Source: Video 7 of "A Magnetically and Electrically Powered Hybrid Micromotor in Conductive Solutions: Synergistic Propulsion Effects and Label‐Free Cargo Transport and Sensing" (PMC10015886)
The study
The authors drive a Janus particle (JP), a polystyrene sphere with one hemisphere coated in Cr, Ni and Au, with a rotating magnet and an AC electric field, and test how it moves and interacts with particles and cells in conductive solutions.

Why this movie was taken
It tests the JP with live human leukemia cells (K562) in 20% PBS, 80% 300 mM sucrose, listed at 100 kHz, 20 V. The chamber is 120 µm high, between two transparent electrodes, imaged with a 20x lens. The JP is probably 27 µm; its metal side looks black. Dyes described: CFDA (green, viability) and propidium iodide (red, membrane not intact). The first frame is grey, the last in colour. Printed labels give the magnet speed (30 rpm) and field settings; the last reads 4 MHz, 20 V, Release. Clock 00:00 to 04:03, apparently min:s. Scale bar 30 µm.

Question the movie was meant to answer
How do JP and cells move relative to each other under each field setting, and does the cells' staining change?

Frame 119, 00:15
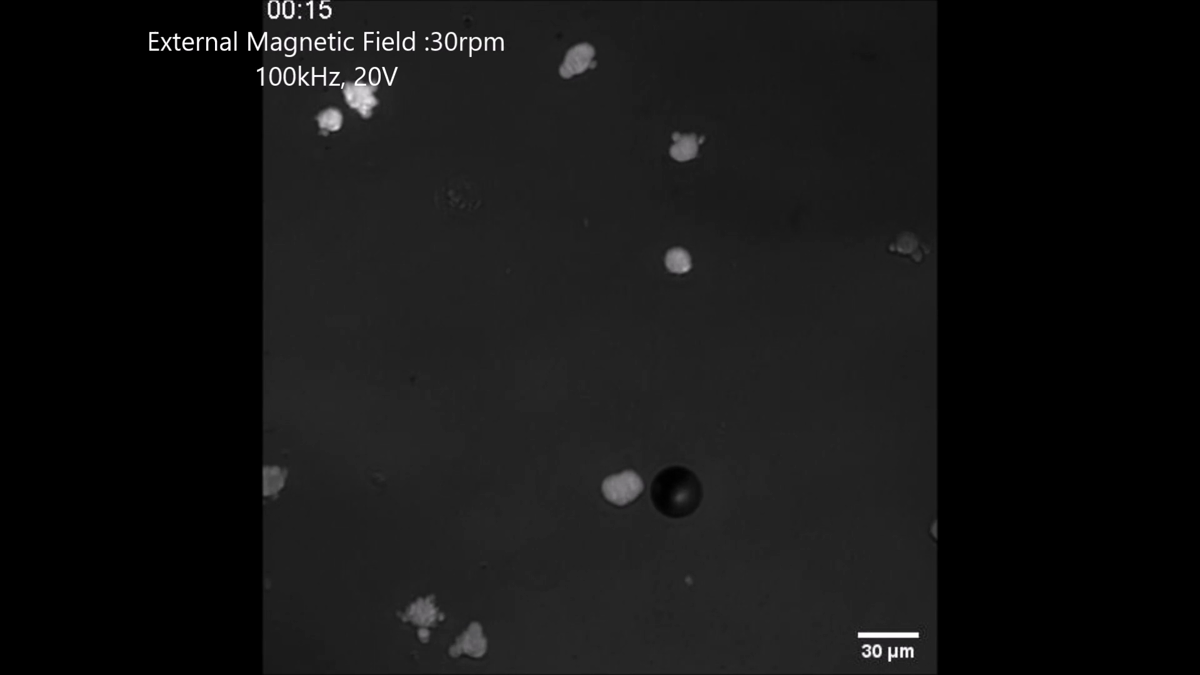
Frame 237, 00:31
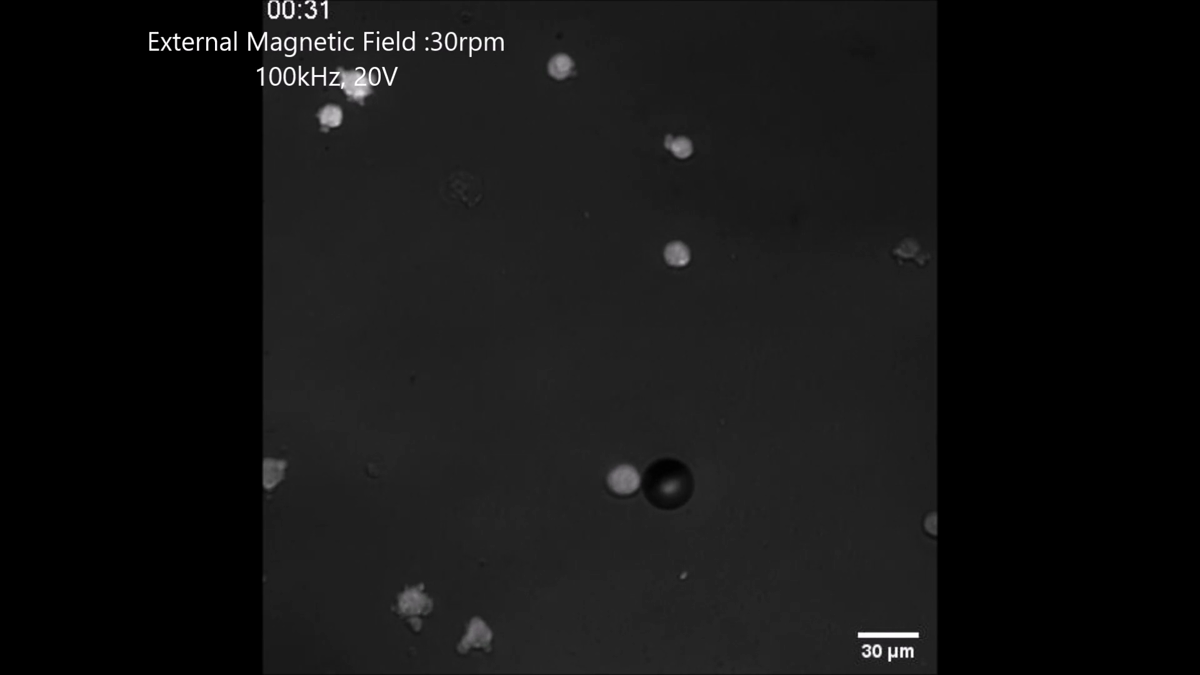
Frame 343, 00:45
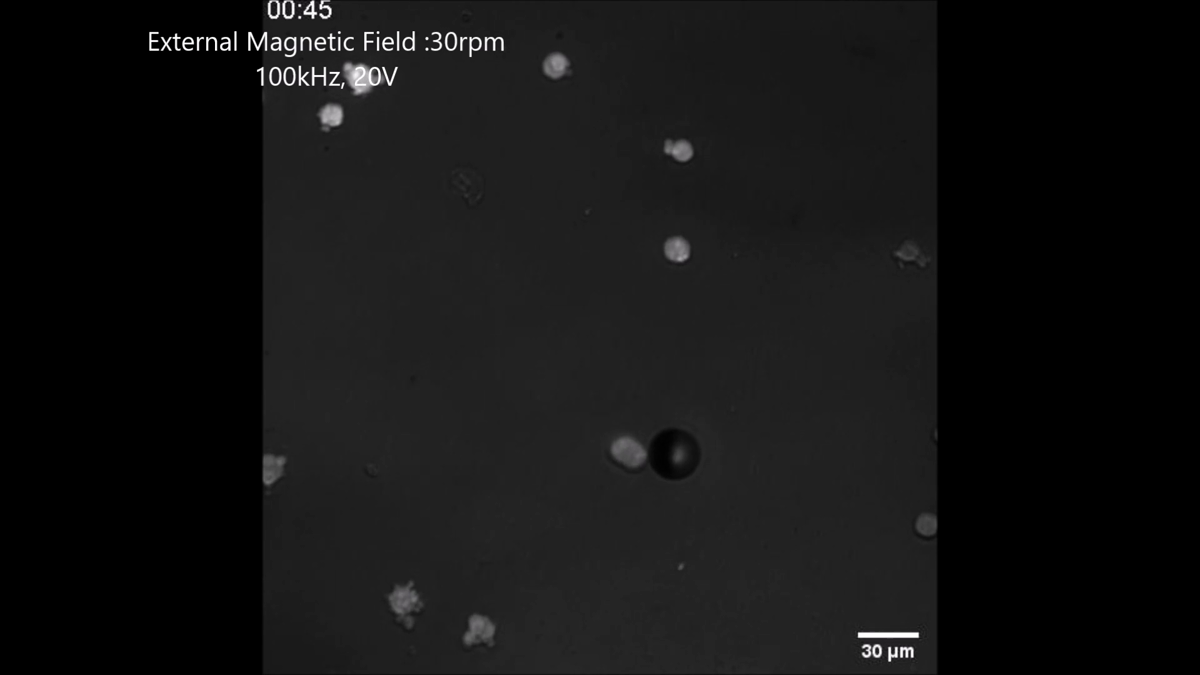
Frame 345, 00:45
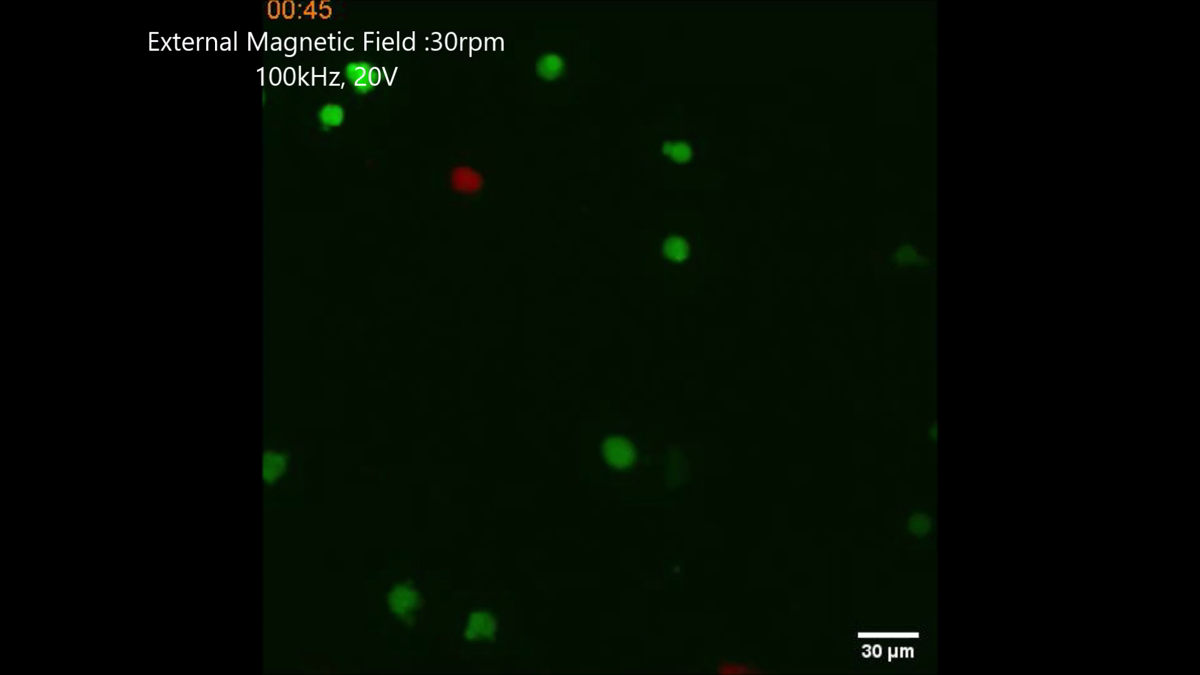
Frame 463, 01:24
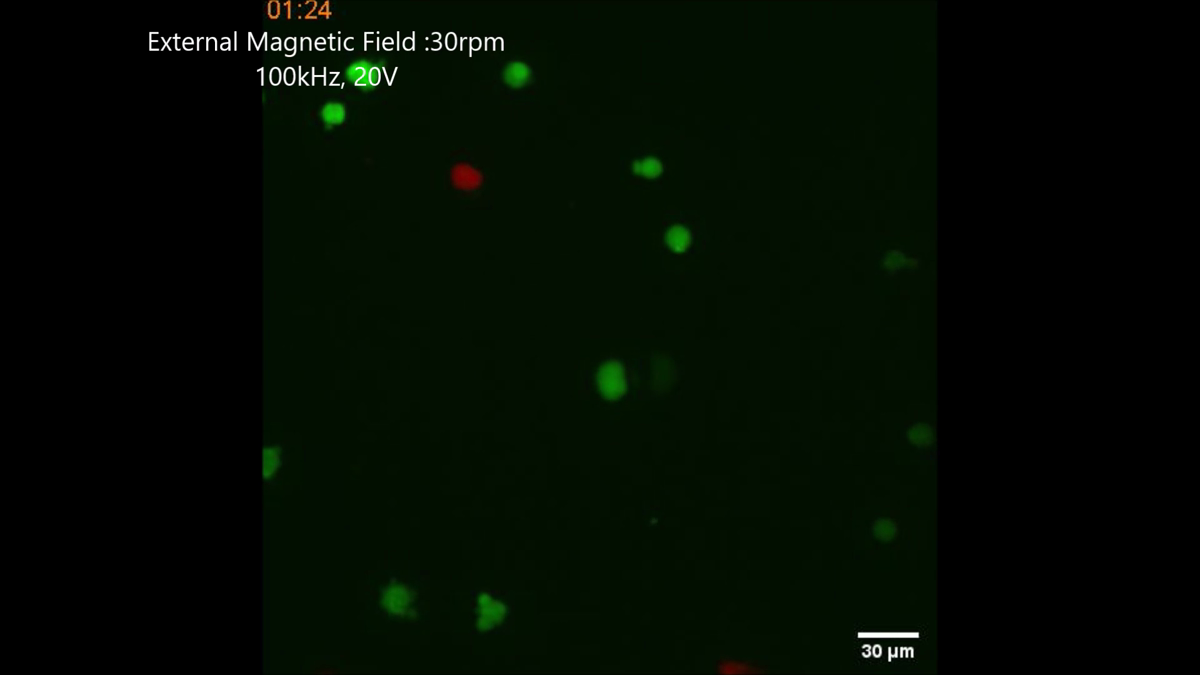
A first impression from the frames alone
Two blebbed cells sit still side by side, then separate after the field comes on. Seen: the pair stays about 25 µm apart for the 14 s before the 100 kHz label. It then widens to about 29-32 µm by 00:25-00:32, about 36-39 µm by 00:45 and about 45 µm by 01:24. One cell moves against the general drift, so shared flow cannot explain it. The earlier notes missed this pair. Knowledge: cells polarized alike by a field perpendicular to the line joining them repel, and the force falls steeply with distance, which fits the slowing separation. Inference: this is a cleaner, particle-free case of cell-cell dipolar repulsion than the round neighbour that was never captured. Such repulsion could limit loading to one cell.

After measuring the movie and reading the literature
Two neighbouring cells part when field starts
Two blebbed leukemia cells lying side by side stay put until the electric field comes on and then slide apart in opposite directions, which fits electrical repulsion at first, but isolated cells also start moving then and the pair later separates even faster at long range, so the cause is not settled.

First, what went against the idea. No voltage series, toggling, tracer beads or particle-free run exists for this movie, so the cause cannot be tested directly. The isolated-cell control failed: of 7 tracked objects without a close neighbour, 4 moved at least 2.1 um by frame 169, as far as the pair's own 2.3-2.6 um, and one moved 6.8 um with its nearest tracked neighbour 69 um away. The distance law fails over the longer record. After 1:30 the pair closes from 46.8 to 37.2 um with the field still labelled on, then parts again at 0.7-1.0 um/s at 38-50 um, faster than at the first onset and much farther apart. Dipole repulsion cannot explain that; drift must. Another cell drifts from 56 to 30 um of its neighbour at 100 kHz.

What is seen is still clear. Two blebbed, CFDA-retaining K562 cells near the lower edge hold 26.4 um for 13 s, steady to 0.08 um. The Janus particle reorients at frame 103, 12 frames after the printed label, and the pair begins to part within 4-6 frames, reaching 32 um at 0:26, 40 um at 0:44 and 46.6 um at 1:22. In the first 5.5 s the cells move -1.55 and +1.49 um along the line joining them, so uniform flow or stage motion cannot be responsible. For frames 109-215 the fitted exponent is 3.3 +/- 0.2, near the 4 of point dipoles. A second close pair also parts, by about 10 um, though a label hides part of it. So 2 of 2 close pairs part in this movie; 0 of 4 other movies gives a clean cell repeat.

My reading is that two things start together: cells loosen and turn in the field, visible as shrinking outlines, and neighbours probably repel briefly. Repulsion is the better guess for the first 12 s (about 55%), but not for the later widening (about 15%). The estimated force is far more than needed, so size does not discriminate.

The paper does not report this; Figure S4A crops the pair from its early panels, while Methods acknowledge cell-to-cell electrical interaction. In-plane repulsion of alike particles is already simulated (PMC6190311) and dipole forces between cells are known (PMC4094478). What remains new is one tracked living-cell example of a known kind, with its cause unproven.

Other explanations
1) Field loosens weakly attached cells (nDEP lift, electro-orientation), which then drift individually. For: E, G and H start moving at onset without a close neighbour; projected areas shrink (E 884 to 570 px, G 1068 to 665, A 1239 to 1030) and blebs rotate; the late 0.7-1.0 um/s separation at 38-50 um shows drift alone can produce such rates. Against: symmetric motion along the axis and 2 of 2 close pairs parting. About 30% alone for the first 12 s; most likely for the later record.
2) Field-driven flow around each cell or at the electrode (AC electroosmotic, electrothermal). No tracer near the pair, so untested. 100 kHz at 2.2-2.6 mS/cm disfavours electrode electroosmosis (established knowledge). About 12%.
3) Uniform flow or stage shift. Excluded for the separation: cells move oppositely and common jumps cancel.
4) Centroid shift from turning blebs: may add 1-3 um (inference), cannot give 20 um. About 3%.
5) The JP: about 128 um from B at onset (positions); the pair stayed still while it rolled nearer. Unlikely.

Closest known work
PMC6190311 (opened, passages), the nearest: simulation of particles in a plane perpendicular to a uniform AC field; alike particles always repel along their joining line. Same geometry and predicted effect; differs in being simulated spheres. What is left as new: one tracked living-cell pair (plus one partly hidden pair) at a field onset in a conductive medium.
PMC4094478 (opened, passages): theory and experiment with MDA-MB-231 cells; cell-cell dipole forces dominate distributions even at low density. Same force, but non-uniform field and chaining, not in-plane repulsion.
PMC8755840 (search opening only, not opened): dipole repulsion between droplets on a surface in a homogeneous field, measured against distance and field.
PMC10015886 (source, opened): names cell-to-cell electrical interaction only.

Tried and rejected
Label time as onset: rejected, JP reorients 12 frames later. Stage drift or splice: rejected. One r^-4 law for the whole record: rejected. The fit to frames 109-463 (exponent 3.15) is not used: rms 0.49 um is far above noise and it spans one-sided motion. First edge measurement of the second pair was contaminated by its neighbour; redone. The fluorescence F-K distance stays 23-26 um, so no further widening there after 0:45. D and E, 57 um apart, came closer after onset (-2.9 um by 0:26). G and K drift together from 56 to 30 um at 100 kHz and about 21 um at 4 MHz: G approaches K despite the field, so repulsion at 30-56 um is not strong enough to stop drift. Video 4 baseline and Video 8 pair: not valid controls.

